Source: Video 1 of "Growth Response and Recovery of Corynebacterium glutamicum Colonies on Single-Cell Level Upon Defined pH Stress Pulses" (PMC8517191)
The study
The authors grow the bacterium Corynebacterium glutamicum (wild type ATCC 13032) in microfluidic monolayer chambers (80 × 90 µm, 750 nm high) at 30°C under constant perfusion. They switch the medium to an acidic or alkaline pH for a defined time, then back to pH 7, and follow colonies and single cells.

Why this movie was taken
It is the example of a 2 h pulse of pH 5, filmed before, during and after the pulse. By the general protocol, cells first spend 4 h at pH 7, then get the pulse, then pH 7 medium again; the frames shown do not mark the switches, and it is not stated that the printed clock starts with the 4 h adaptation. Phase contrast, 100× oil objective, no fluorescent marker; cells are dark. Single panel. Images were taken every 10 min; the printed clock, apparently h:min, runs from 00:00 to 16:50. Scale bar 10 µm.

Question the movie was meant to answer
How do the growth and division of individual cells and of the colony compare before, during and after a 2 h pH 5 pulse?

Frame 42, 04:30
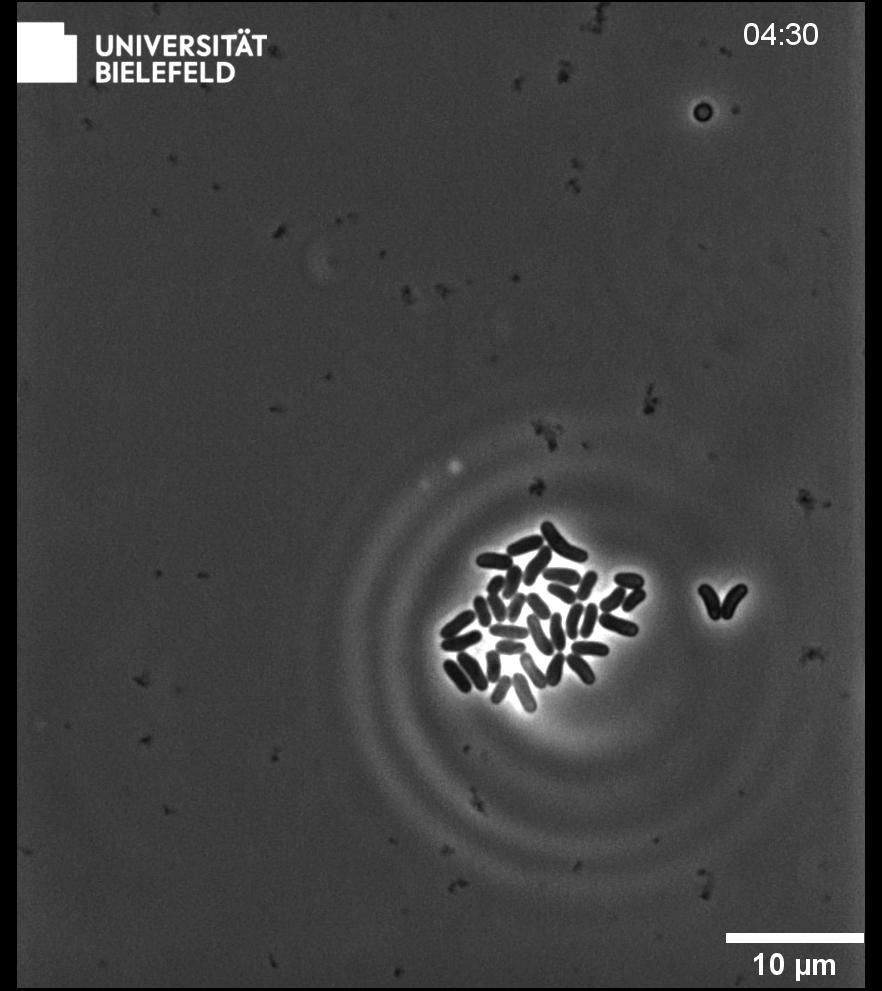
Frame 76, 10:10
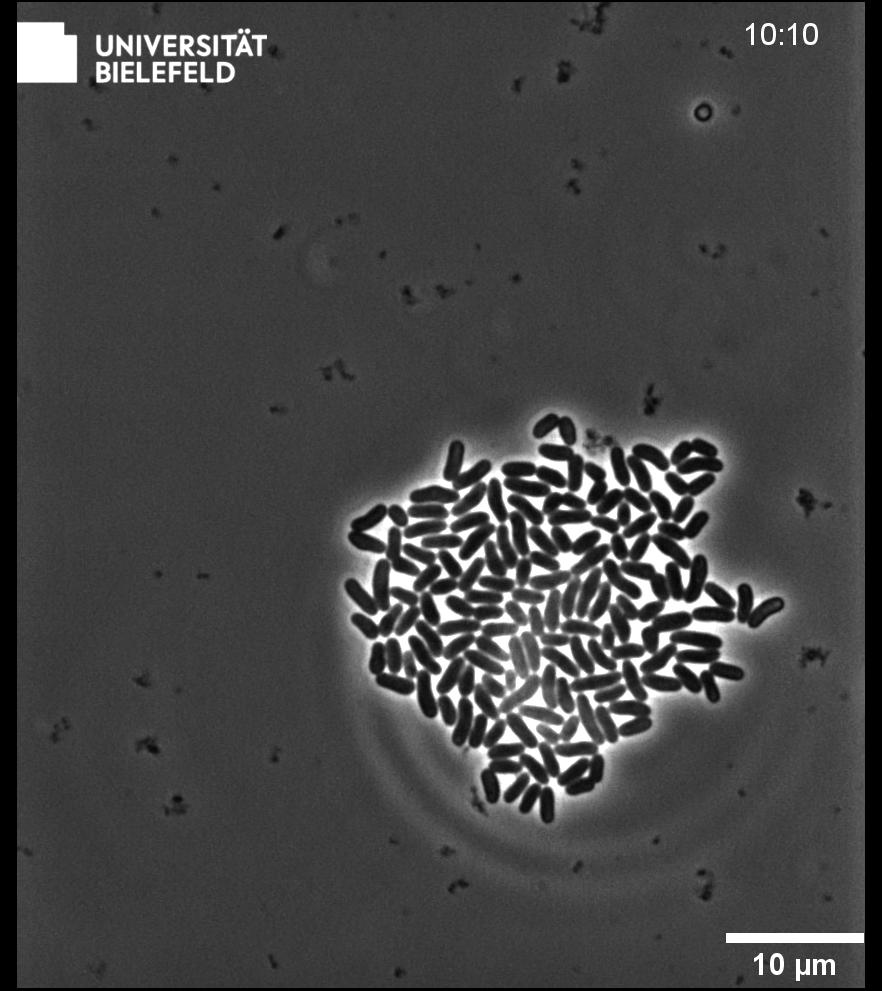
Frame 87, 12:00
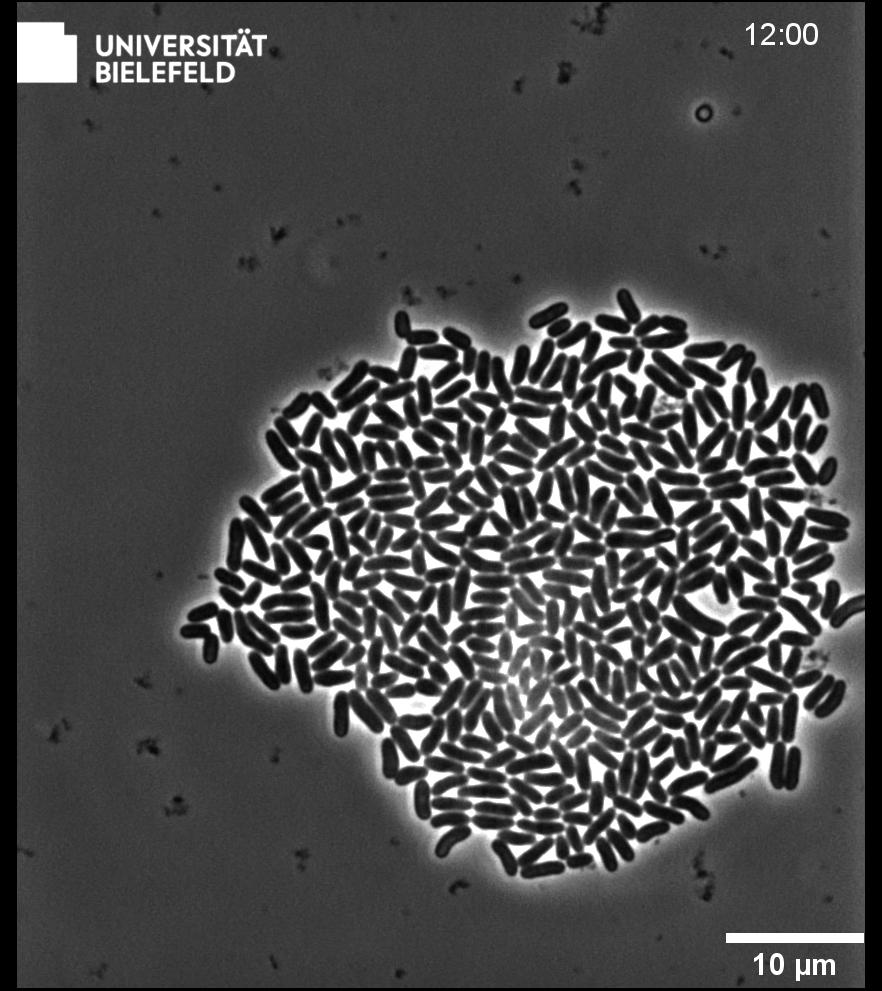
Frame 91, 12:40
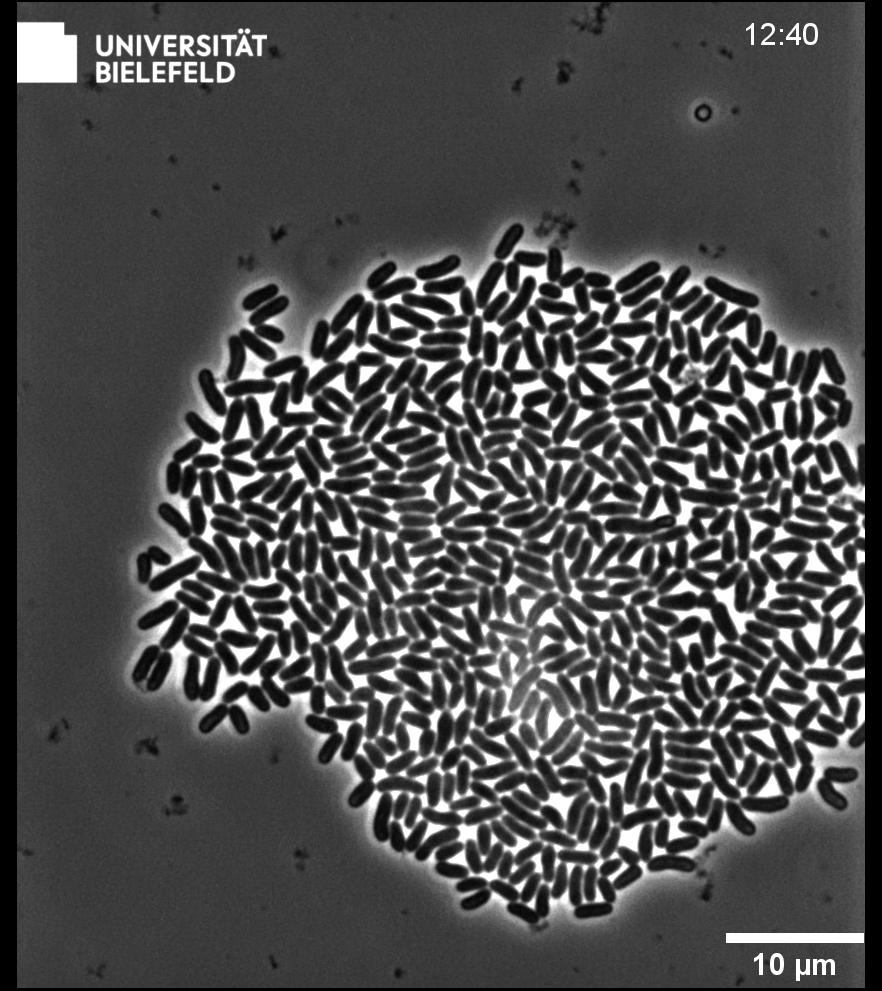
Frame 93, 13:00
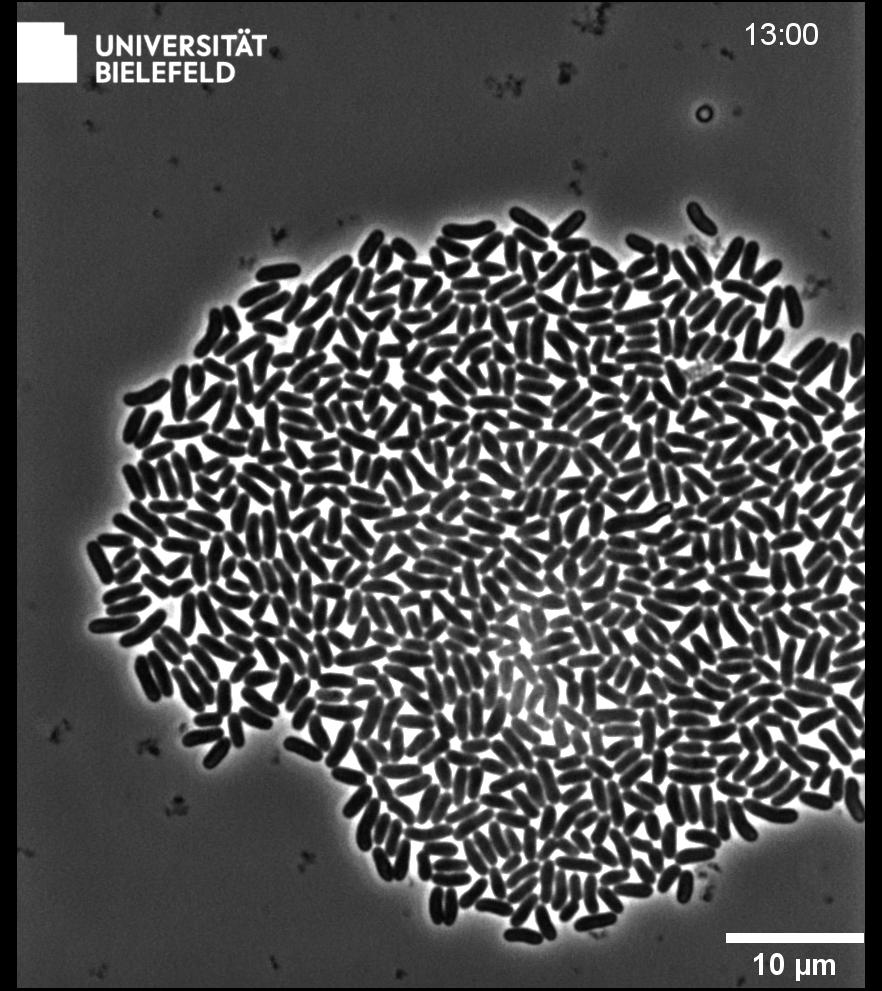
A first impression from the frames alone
Both members of the one isolated pair fail to recover, while most colony cells restart. Seen: both cells lengthen until about 04:00, stop with the colony, and never lengthen or divide through 12:00. Two adjacent cells sharing a rare fate (the paper lists 8 of 117 non-growers after this pulse) suggests the outcomes are not independent. Inference: they are probably sisters that inherited a vulnerable state, or separation from the colony removes protection. The known rim non-grower fits the second idea, but the interior one does not. Contact with growing neighbours later did not rescue them.

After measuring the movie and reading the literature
One of two stray sister bacteria restarts late
After a two-hour acid pulse, a stray pair of bacteria, probably sisters, both stalled for hours, but one of the two then slowly lengthened again before leaving the picture while the other did not.

What is untested comes first. No lineage or position statistics were made, no unpulsed isolated pair exists in the supplied movies, and this is one pair. The cause of its delay cannot be decided here.

The first reader saw a V-shaped pair of Corynebacterium cells, detached from its colony before a 2 h acid pulse, and concluded that both failed to recover. The pair is real. It appears at 03:30, apparently when one of two adjacent rim cells divides and its daughters are displaced (descent inferred). Both cells lengthen until about 04:20 and stop with the colony. Neither divides while in view.

The claim that neither lengthens again fails for one of the two. The right cell creeps from 2.83 to 2.97 µm between 06:30 and 10:10, then reaches 3.21 µm at 11:50; its rate rises from 0.025 to 0.15 and 0.21 µm per hour. The left cell's length does not rise. Cautions: the left outline area drifts down by up to 0.5 µm² near the colony, more than the right cell's area gain, and straightening could add to a straight-line length. During the pulse the left cell abruptly pales and its outline shrinks at 05:20, later reversing; the right declines only slightly.

Shared complete failure is therefore unlikely, but a shared tendency to be late is not excluded: both cells lag most of the colony. Of three inferred sister pairs looked at, two differ (this one, and a lower-left pair judged by eye) and one agrees (the inferred cousins, both dividing). Late cells also occur in and at the edge of the colony, which weakens the isolation idea without testing it. The restart follows contact with the colony by about an hour, so 'contact did not rescue' cannot be stated; contact cannot be credited either.

The ending is cut off. The right cell meets the image edge at 12:00, about 6 h after the pulse. The paper's cell A.1, from this colony, divides at about 6.6 h, and some cells after this pulse first divide at about 9.5 h. The right cell fits that long-lag state; the left fits a non-grower or a longer lag.

The other movies do not help: none has such a pair, and Videos 2 and 4 appear to be the same footage under two titles.

The states are in the paper; the pair is cropped out of its figure. Sister differences arising before stress are known in E. coli (PMC3527273). This is ordinary lag variation, with one weak, untested lead about paling.

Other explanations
1. Shared sister tendency to long lag or failure. FOR: 2 of 2 cells of the pair are late; in the inferred cousin pair 2 of 2 cells divide, at about frames 61 and 67, which is concordance of fate within a sister pair. AGAINST: the stray pair is discordant in pulse response and later lengthening; in a lower-left rim pair born at frame 35, one cell divides at frame 64 and the other is undivided at frame 72 (by eye). So of 3 inferred sister pairs looked at, 2 differ and 1 agrees; they were not chosen at random and this cannot test correlation. The cousins' recovery speaks against a defect inherited from the grandmother, not against one in the mother. About 20%; a shared complete failure is less likely, about 7%.
2. Isolation removes protection. FOR: the only isolated pair (1 of 1) is late, and the right cell restarts about an hour after contact. AGAINST: at least 3 other late cells were seen in or at the edge of the colony (lower-left rim cell; cell near (522,692) unchanged to frame 72; A.1, Fig. 5A). No control. About 15%.
3. Injury on detachment. AGAINST: 2 of 2 cells grew normally for the next 40-50 min. About 5%.
4. Outline or halo artefact, or straightening, producing the late lengthening. FOR: the left area drifts; length is a straight-line extent. AGAINST: the right rises steadily over nine frames while the left, nearer the colony, does not. About 10%.
5. Chance: two independent late cells. Not excluded. Rivals 1, 2 and 5 are not exclusive of each other or of the best reading.

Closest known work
Nearest, PMC8517191 (source, opened): same movie; long lag with slow creep then regrowth (A.1), and non-growers. Not there, in what was read: the pair, and any comparison of sisters.
PMC3527273 (opened, passages): E. coli under streptomycin; 12 of 15 nodes of sisters born before stress gave significantly different progeny, with inheritance within sub-lineages. Same: sisters can differ before stress. Differs: organism, stress, reporter, many lineages.
PMC6978421 (abstract only): mycobacterial poles have a variable lag before fast growth; no acid pulse.
PMC13155453 (abstract opening only): M. smegmatis, delayed recovery after serine hydroxamate.
Left as new: only the description of this one pair, with a pulse-time paling in the cell that did not lengthen again.

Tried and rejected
Perimeter-based rod lengths merged or split the two cells. A colony-area threshold lost cells in the bright ring; not used. A first tracker for frames 71-88 jumped to neighbours and was replaced by hand-placed seeds with outlines checked by eye; frame 56 failed there and is covered by a check. One plotting script crashed and was rerun. 'The left cell is flat' holds for length only, not for outline area. A fate table of all colony founders was not made. Three literature searches found no direct match for sister correlation in C. glutamicum stress recovery.

